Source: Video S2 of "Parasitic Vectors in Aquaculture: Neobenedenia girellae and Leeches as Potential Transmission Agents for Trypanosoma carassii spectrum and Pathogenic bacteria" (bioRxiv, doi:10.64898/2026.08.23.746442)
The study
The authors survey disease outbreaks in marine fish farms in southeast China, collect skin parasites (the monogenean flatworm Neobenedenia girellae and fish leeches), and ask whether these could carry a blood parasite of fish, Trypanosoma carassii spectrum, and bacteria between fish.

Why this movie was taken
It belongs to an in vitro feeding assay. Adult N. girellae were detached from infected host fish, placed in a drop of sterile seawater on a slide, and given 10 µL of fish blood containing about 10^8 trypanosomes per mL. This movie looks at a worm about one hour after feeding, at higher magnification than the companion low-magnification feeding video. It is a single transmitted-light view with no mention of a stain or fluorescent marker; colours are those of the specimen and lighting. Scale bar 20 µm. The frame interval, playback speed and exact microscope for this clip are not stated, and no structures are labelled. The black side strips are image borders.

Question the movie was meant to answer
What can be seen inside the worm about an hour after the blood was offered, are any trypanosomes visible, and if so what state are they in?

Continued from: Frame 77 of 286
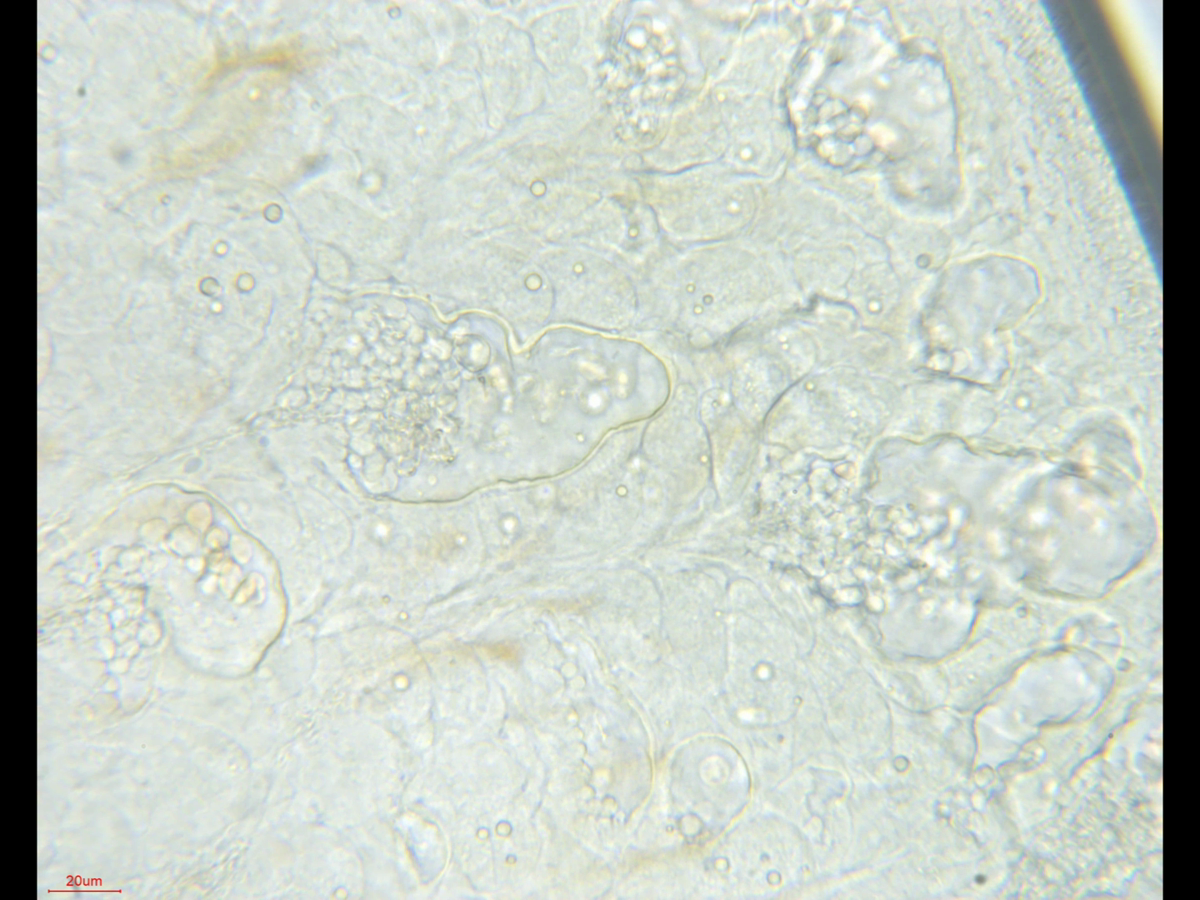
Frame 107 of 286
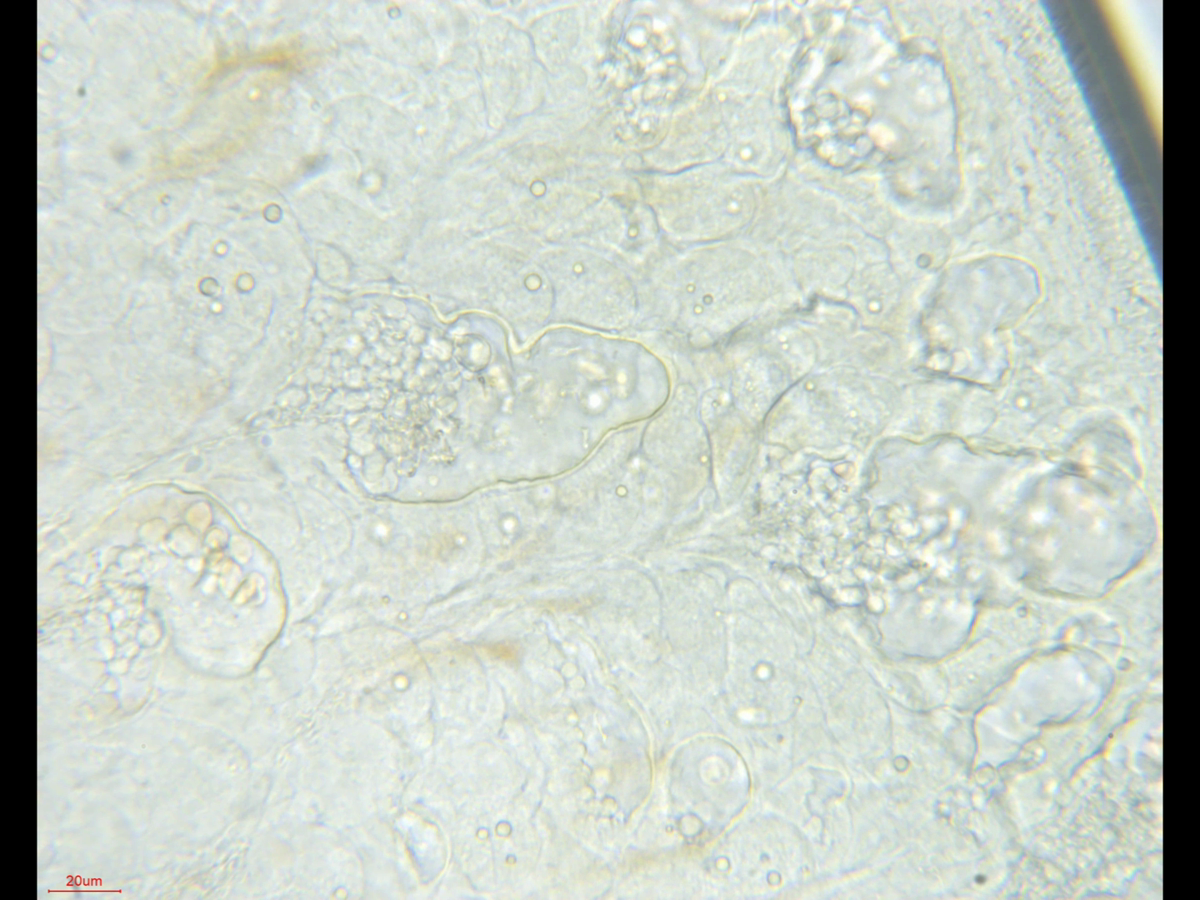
The slender body in the central sac stays compact at first, then extends into a rod about 6–7 µm long standing off the lower wall. The wall, the round globule and the short bright bodies hold their shapes meanwhile, so this is the cell turning or unfolding back into the plane, not the tissue moving. One end stays close to the wall. *T. carassii* can anchor to cells and surfaces by its posterior end while the flagellum moves freely (PMC6759355); loose attachment here is possible but not shown.

The worm's tissue is at rest. The marginal sacs creep by only about 0.1 µm, and the deeper sacs keep their walls and folds, with no sign of a repeating contraction. Most globules hold their packing, so the contents are not visibly being emptied or lysed. Small spots in the clear fluid wobble slightly in place without bending, as passive particles would, which makes a useful contrast with the slender body.

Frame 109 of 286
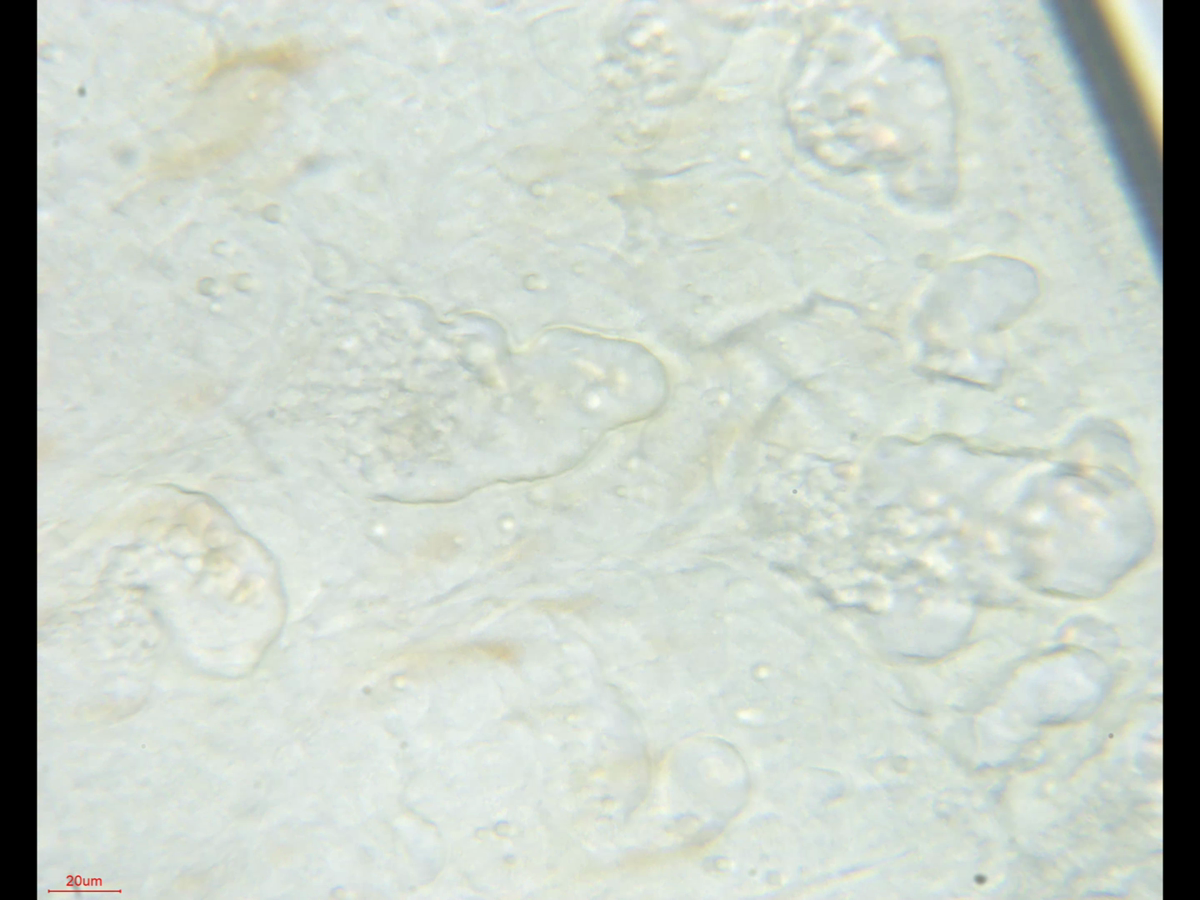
The worm is not visibly moving here. Fine detail in the globules, sac walls and parenchyma drops out at once in a single recorded view, so this is a momentary loss of image detail, by defocus or compression, and should not be read as lysis or emptying of the contents. The sac outlines stay where they were.

The rod-shaped slender body near the lower wall of the central sac fades with everything else of its size, leaving only a faint trace, so its fading is no evidence that it swam away or died. The brown tint of the patches and of the inner curved sac remains, as a broad absorbing colour would when fine edges are lost. It could be haemoglobin-derived pigment from a blood meal or the worm's own pigment, and this view adds nothing to separate them.

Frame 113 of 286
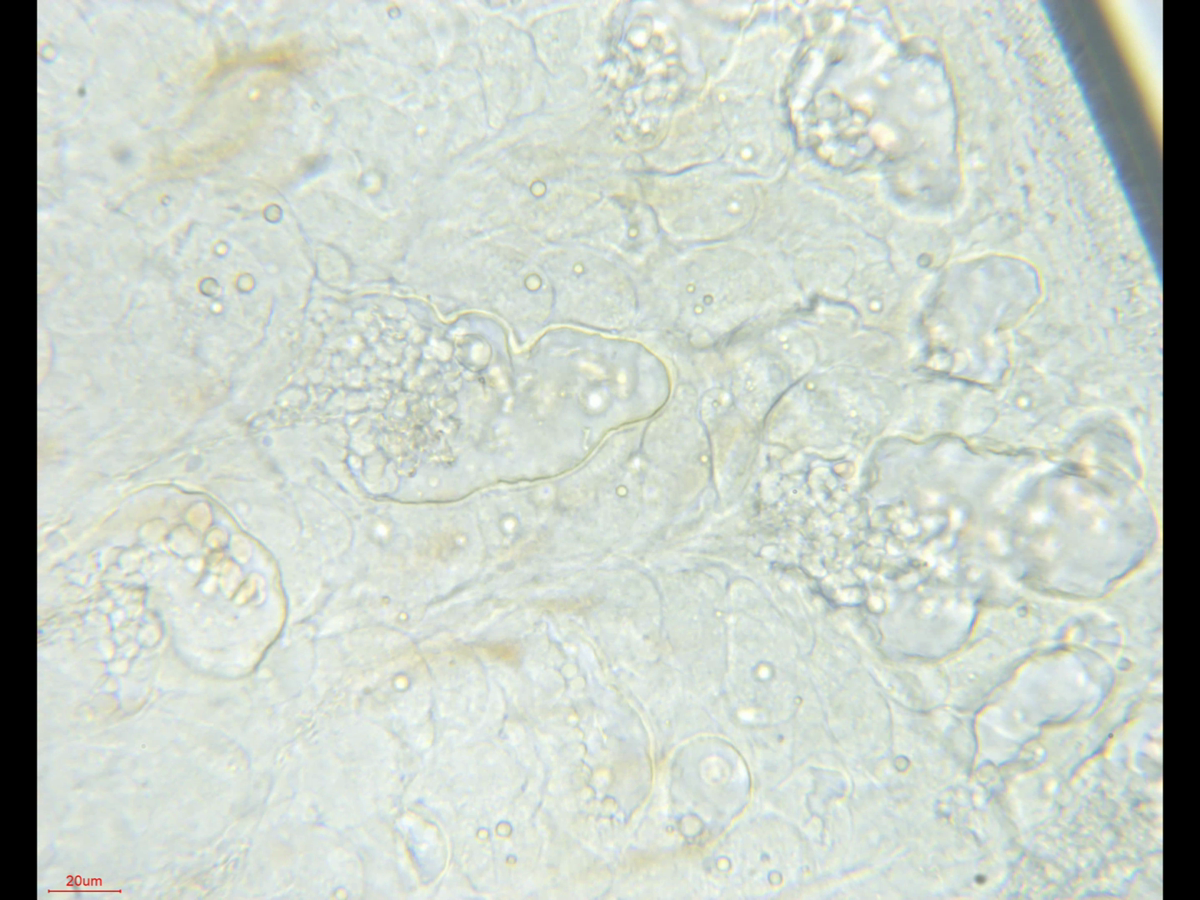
The worm's tissue comes through the blurred view unchanged. When detail returns, the sac walls have the same folds and the globules sit in the same heaps, so no lysis, emptying or mixing of the contents occurred.

The slender rod-shaped body in the central sac is back with the same length and nearly the same orientation, one end close to the lower wall. It has paused in this posture for several views, after bending repeatedly before. A live trypanosome held at one end could rest like this, and the pause is too short to suggest that it has stopped moving.

The sharper view also shows the tint lying within individual globules of the inner curved sac, which would fit vesicles holding digested blood pigment, though yolk-like or other stored material is possible. The parenchyma around the sacs contains rounded cell-like outlines and scattered smooth, refractile spheres of a few micrometres, probably lipid droplets.

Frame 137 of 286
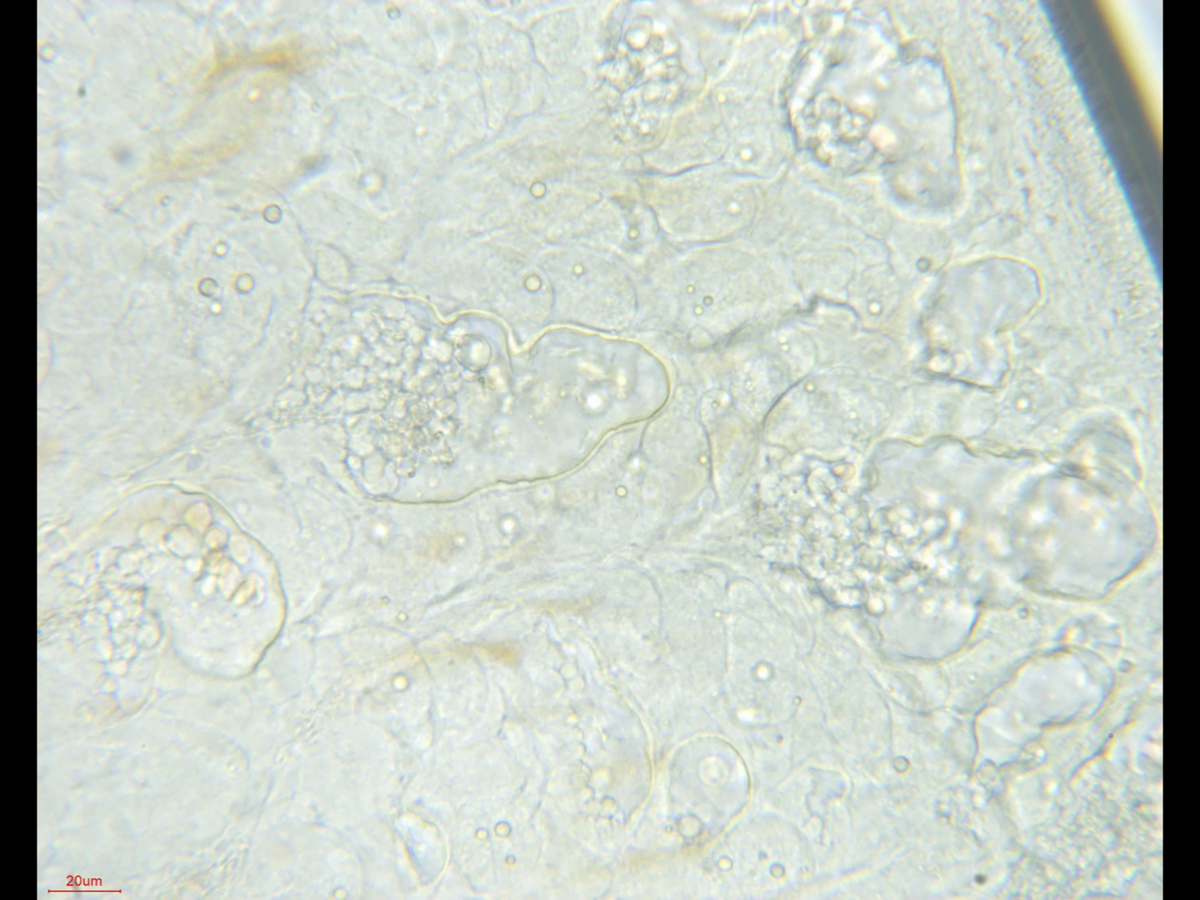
The slender body in the central sac leans over and bends along the lower wall. The upright rod tilts, curves and lengthens to about 10 µm, and late in the interval a thinner, fainter filament shows beyond its upper end. A stouter body tapering to a fine filament would fit a trypanosome with a free flagellum, although the filament is near the limit of detail. Beside the globules of the large marginal sac, a small hooked body pokes out briefly and is gone by the next view, possibly a second cell.

The worm's margin now moves back the way it came. The marginal sacs and a refractile droplet return by about 0.5–1 µm along the body edge while the deeper sacs hold still. Settling in one direction would not do this, so weak body-wall muscle activity or a pressure change becomes more likely.

Granules are also shifting in a narrow strand that runs from the base of the large marginal sac into the deeper tissue, and the changes spread toward the sac. If the strand is the stem of a gut branch, its contents are being pushed outward.

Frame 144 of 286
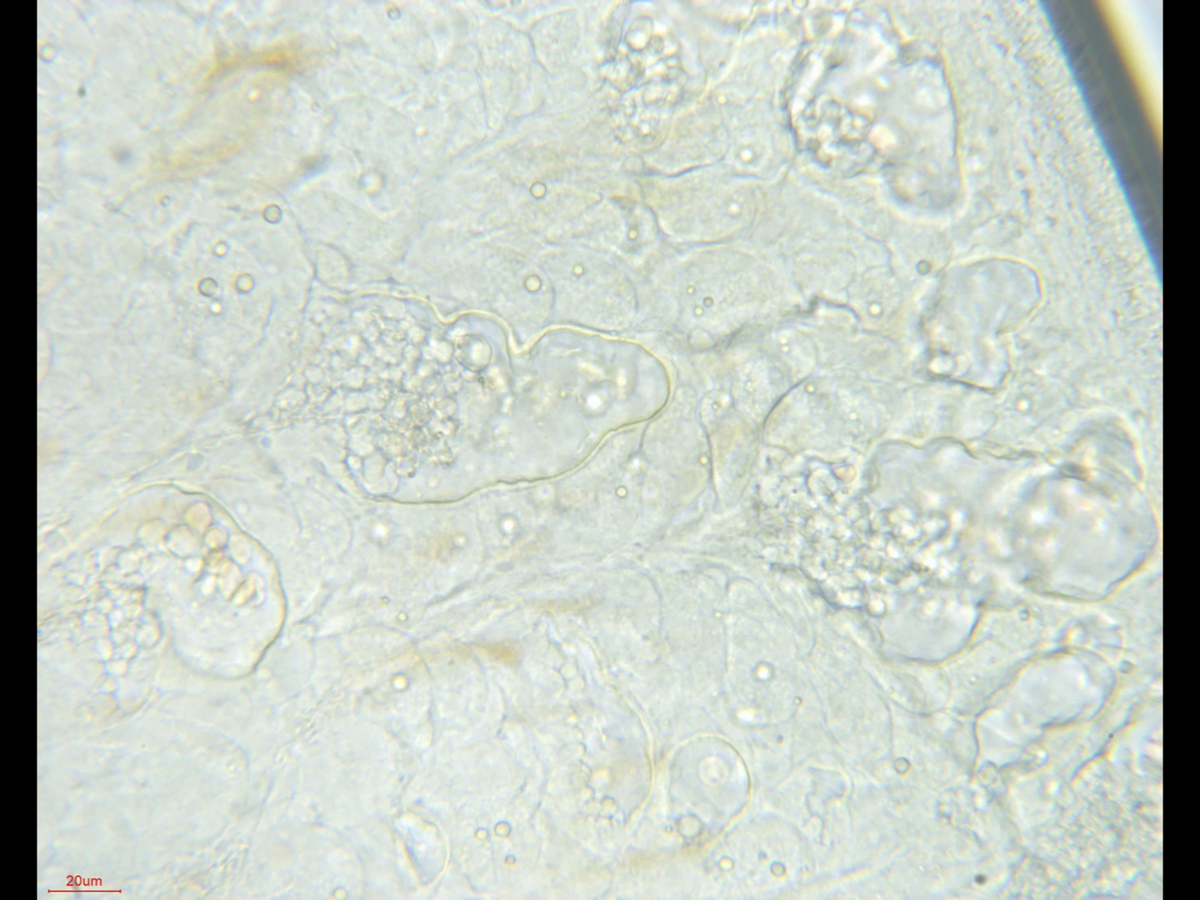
The slender body in the central sac lies as a shallow curve along the lower wall and changes little over these frames, which contain only about two distinct views. The faint filament beyond its upper end is less distinct. Its recent bending makes this a pause in posture, not evidence of death.

The worm's margin keeps moving back along the body edge, by about 0.4 µm for the small marginal sac and nearly 1 µm for the droplet beside it, while the deeper sacs hold still. The tissue is thus relaxing or being pulled in the opposite direction to its first slip, without visible squeezing of the sac walls.

The short bright bodies in the central sac and the larger round globule beside them hold their places. Small spots and faint streaks in the small marginal sac vary slightly without following a path, and passive wobble is enough to explain those.

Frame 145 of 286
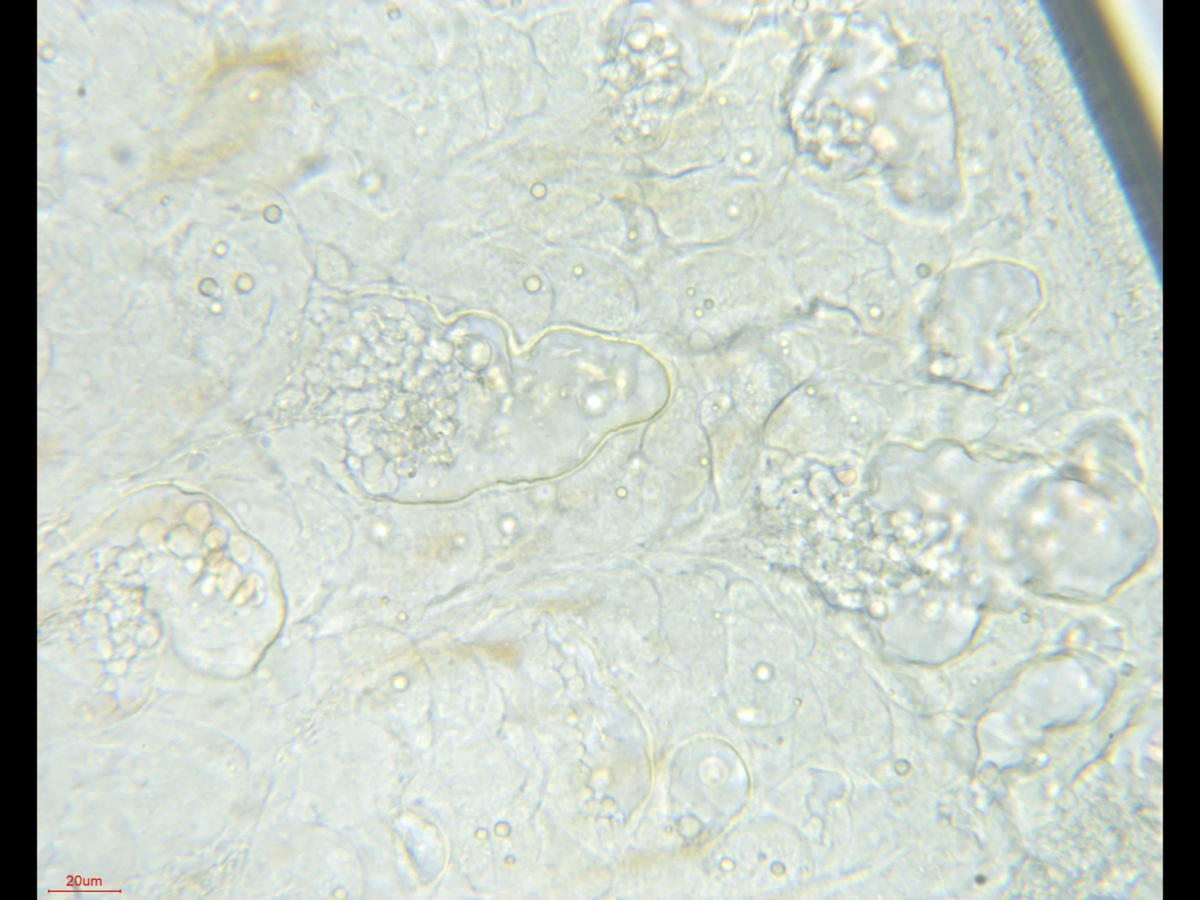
The worm's margin takes a further step backward. The small and large marginal sacs, with the globules and the tinted body at the heap's inner end, move together by about half a micrometre along the body edge, opposite to the first slip, and the droplet beside the small sac moves nearly 1 µm. The central and inner curved sacs hold nearly still, so the movement is local to the tissue under the body margin. It continues the reversal already under way, which suits weak body-wall muscle activity better than one-way settling.

The slender body along the lower wall of the central sac is a little more curved at its free lower end, a small change in keeping with slow bending. The short bright bodies keep their cluster and shape. One new view is too little to judge how fast the cell moves.

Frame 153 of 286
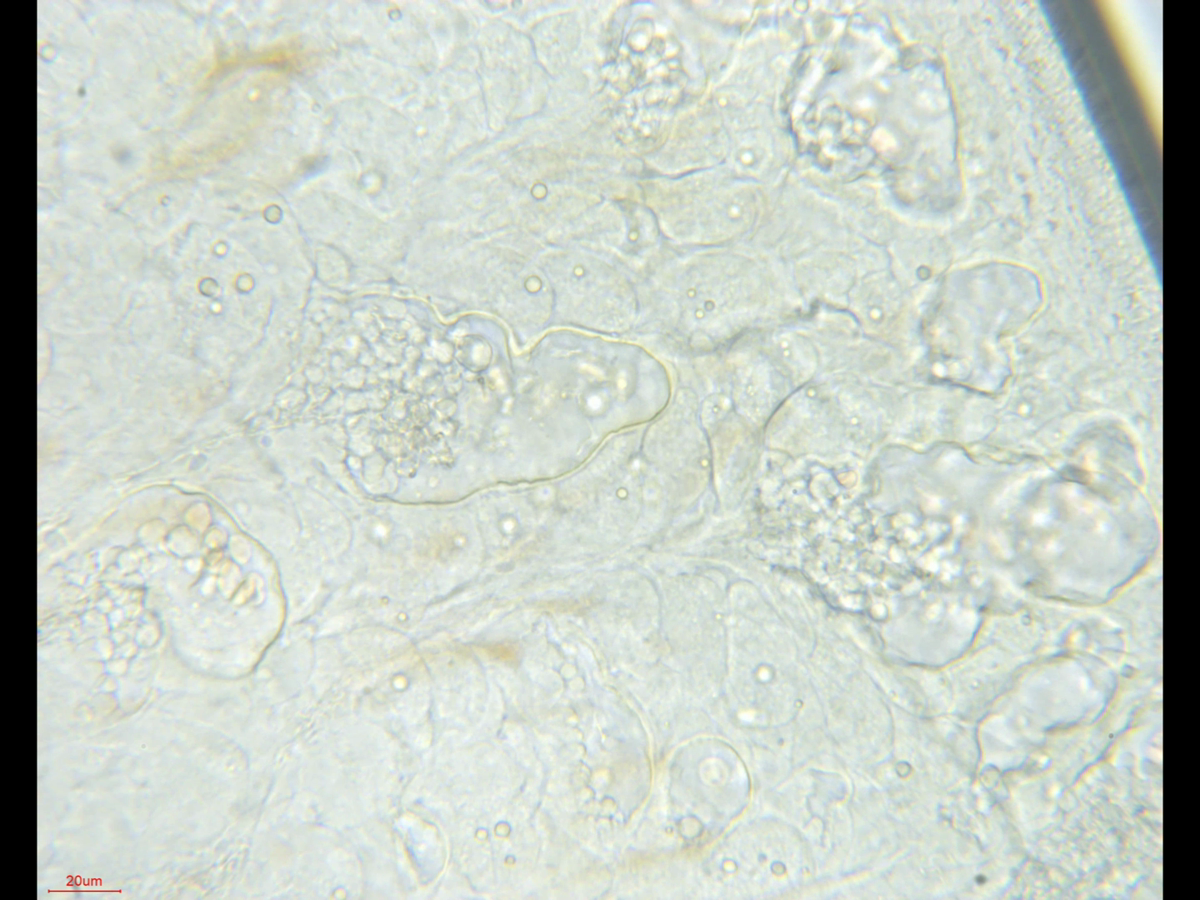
The slender body in the central sac straightens at its lower end, and a fine filament again stands out beyond its upper end. Body and filament together now span about 12 µm in this plane. The wall beside them is unchanged and the short bright bodies keep their shapes, so the cell is again reshaping itself. A thicker body with a fine extension strengthens the reading as a trypanosome, though no nucleus or undulating membrane can be resolved.

The worm's margin moves back a further half micrometre along the body edge while the central and inner curved sacs hold nearly still, and the sac walls show no squeezing. Globules in the heap of the large marginal sac shift slightly against one another as the tissue slides, but none bursts.

In the narrow strand leading to that sac, granules keep changing along much of its outer part, as if its contents were moving toward the heap.

